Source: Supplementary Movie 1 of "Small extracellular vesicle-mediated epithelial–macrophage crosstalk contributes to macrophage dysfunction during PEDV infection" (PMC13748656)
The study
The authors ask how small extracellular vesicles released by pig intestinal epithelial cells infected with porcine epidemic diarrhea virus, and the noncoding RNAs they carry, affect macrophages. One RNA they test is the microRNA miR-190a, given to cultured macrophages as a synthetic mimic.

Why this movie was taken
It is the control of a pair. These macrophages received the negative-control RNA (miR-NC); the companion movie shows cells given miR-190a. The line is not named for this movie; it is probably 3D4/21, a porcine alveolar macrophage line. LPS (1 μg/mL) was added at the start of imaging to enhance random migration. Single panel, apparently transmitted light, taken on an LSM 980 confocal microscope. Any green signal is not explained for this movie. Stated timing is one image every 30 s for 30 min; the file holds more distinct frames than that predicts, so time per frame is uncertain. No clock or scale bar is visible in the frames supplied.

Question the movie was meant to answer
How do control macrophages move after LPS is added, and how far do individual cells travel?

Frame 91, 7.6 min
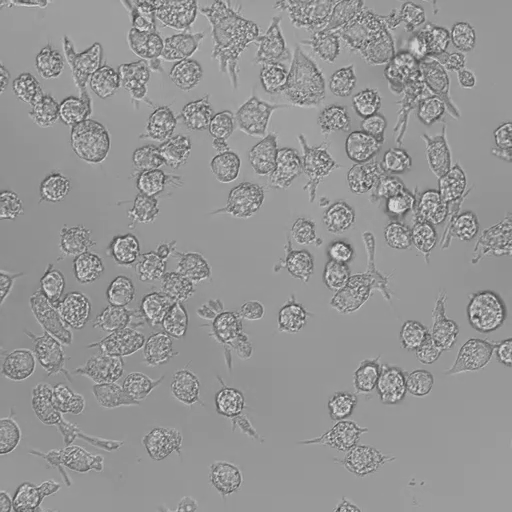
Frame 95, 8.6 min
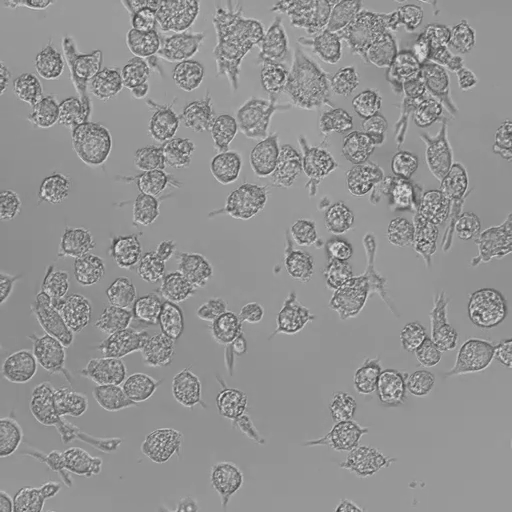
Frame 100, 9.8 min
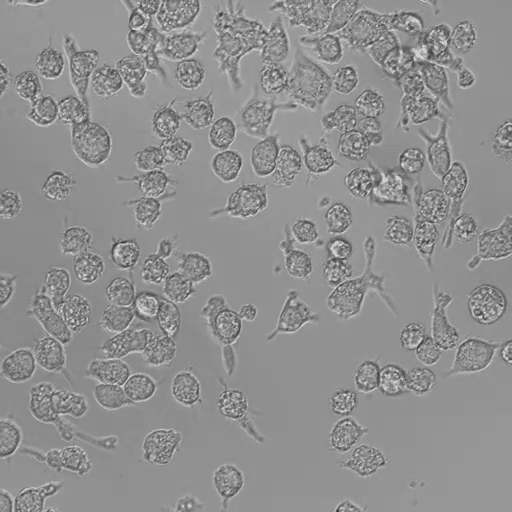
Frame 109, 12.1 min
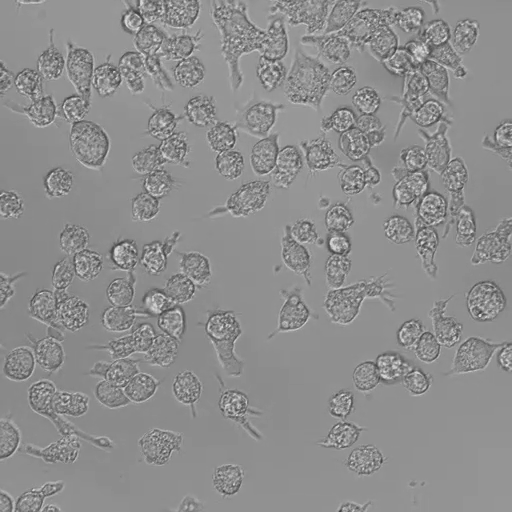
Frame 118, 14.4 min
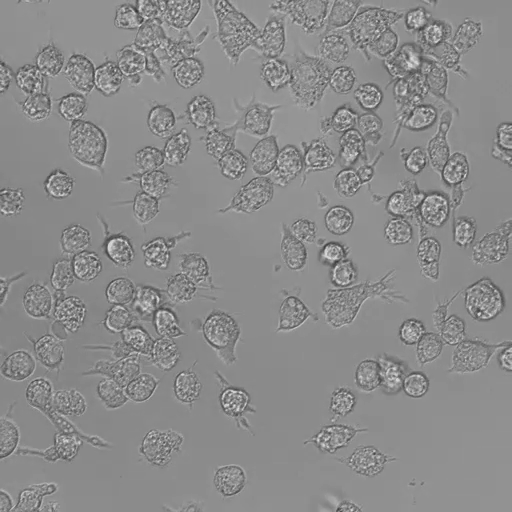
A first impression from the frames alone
A stationary neighbour starts moving toward the cell that becomes fluorescent, soon after that signal would have begun. Seen: this macrophage barely shifts until about frame 84. It then advances steadily toward the pale cell by well over half its own diameter, ends touching it, and leaves a small knob on its trailing side. The fluorescent cell also drifts back slightly toward it. Because frames 121-180 repeat frames 61-120, the signal onset near frame 139 corresponds to frame 79, so movement follows onset. The round macrophage above stays nearly still. Known: dying cells release nucleotides and lipids that attract phagocytes. Inference: this could be local attraction to a damaged cell, which would be a directed step inside an assay meant to show random migration. Chance, or pulling through shared contacts, is equally open with one case.

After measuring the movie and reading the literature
Macrophage reaches a glowing neighbour, probably by chance
One previously still macrophage (1 cell, 1 movie) pushes its front about half a cell width and touches a neighbour that had begun to glow minutes earlier, but a third to a half of ordinary cells are approached just as much in the same time, so attraction is not shown.

The tests that would decide cause (a dead-cell marker, nucleotide blockade, repeated damaged targets) cannot be run on these files, and the chance test that could be run does not favour attraction. What is seen is one mover, one green target, one movie.

The movement is real. The file holds three copies of one 60-point recording: green (1-60), transmitted light (61-120), merge (121-180). Sixty points at 30 s give the stated 30 min. There is no drift. The granular macrophage's right edge is still (SD about 0.5 px) for about 11 min, then advances about 0.8 px per frame from frames 82-84 and touches the pale cell near frames 98-103. The front moves 12-16 px, about half a cell width; the centre moves much less and a knob stays behind. The pale cell drifts back 8-10 px and closes much of the gap itself.

Visible green appears in the pale cell at frames 71-79, a few minutes before the edge moves, so the reported order holds. Its timing is uncertain because the cell comes into focus as green rises (r -0.85; detrended -0.55), although none of 6 other focusing cells became comparably green. What green reports is not stated for this movie in the passages read.

Is the step directed? Treating every other tracked cell as a pseudo-target, at least one neighbour approached as much in 22 of 65 cases in one window and 32 of 64 in another. Of 53 cells that rested for 9 min, 35 then stepped at least 5 px. Eight other neighbours of the pale cell show no consistent approach after green (means +0.4 and -0.3 px; 5 and 4 of 8 positive). Against my reading: they were slightly more negative before green (-0.8, -1.6 px); a fixed-window approach of this size to a random direction is uncommon (5.6%); and single random gaps close in only 4% of windows. The case was picked after viewing, and several neighbours and windows were available, so these single-trial rates overstate its rarity. The tracker under-reads the mover, so power is low.

The companion movie offers no comparable green-onset cell (0 of 1). The paper uses the movies only for pooled trajectories; Fig. 4E could not be opened. Macrophage attraction to nucleotides from dying cells is established, and the warning that blind cells also meet targets is in print with a proper test. Chance contact is my judgement at about 85%; the mechanism is untested and nothing new is established.

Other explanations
1. Attraction to a damaged or dying cell (about 8%). For: timing order, direction, lasting contact, the small before/after change in neighbour approach, known find-me biology. Against: pseudo-target rates 22/65 and 32/64; neighbours inconsistent; no engulfment seen; death not shown and the green label unexplained; n = 1. The decisive tests (apyrase, P2Y blockade, dead-cell dye, laser damage) cannot be run here.
2. Pulling through shared contacts, or a shift with the cell below, which moves about 20 px left (about 7%). For: pale and lower cells move back together. Against: the mover advances with a leading edge across clear background.
3. Focus effect on the green onset (concerns timing, not movement; unresolved). For: green and transmitted-light brightness of the pale cell are anticorrelated, r -0.85, detrended -0.55. Against: 0 of 6 other cells that darkened likewise gained comparable green (largest 2.1 to 4.1), so focusing alone does not make a cell this green.
4. Drift or splice artefact: excluded for the movement.

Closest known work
PMC8298713 (opened), nearest: says an observed immune cell-target encounter does not show chemotaxis, and tests steps against a blind-migration null and randomly repositioned targets; same problem, but NK and tumour cells with many trajectories.
PMC6779894 (opened): P2Y12-positive macrophages migrate toward ADP from dying melanoma cells, reduced by apyrase and P2Y12 antagonists; same proposed mechanism, but population Transwell.
PMC8213124 (abstract only): chemokines on apoptotic blebs as find-me signals.
PMC6916289 (abstract only): P2Y12 targets microglial processes to damage.
PMC12539023 (abstract only): 3D4/21 cells fail to respond to LPS; relevant if that line was used.
Left as new: nothing established; only an anecdote of one macrophage and one sibling.

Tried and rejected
NCC template tracks lost the mover on its trailing knob; watershed propagation merged cells; early texture-LoG versions split cells; dense flow also stuck on the knob. The kymograph edge was kept for the mover and the texture-LoG tracker for population comparison with the mover measured the same way; it under-reports the mover and is noisy when cells touch. The gap test was checked on the mover's own gap (16 px to 5 px, then gone). My first neighbour average (4 of 9 positive, mean -0.5) wrongly included the mover; a check replaces it. Other local green increases inspected: a round cell in the main movie (479, 315) and a small cell in Movie 2 (171, 306), punctate or intermittent; no neighbour contact seen in the frames shown. Candidates at (412, 101) and Movie 2 (203, 120) were not followed.

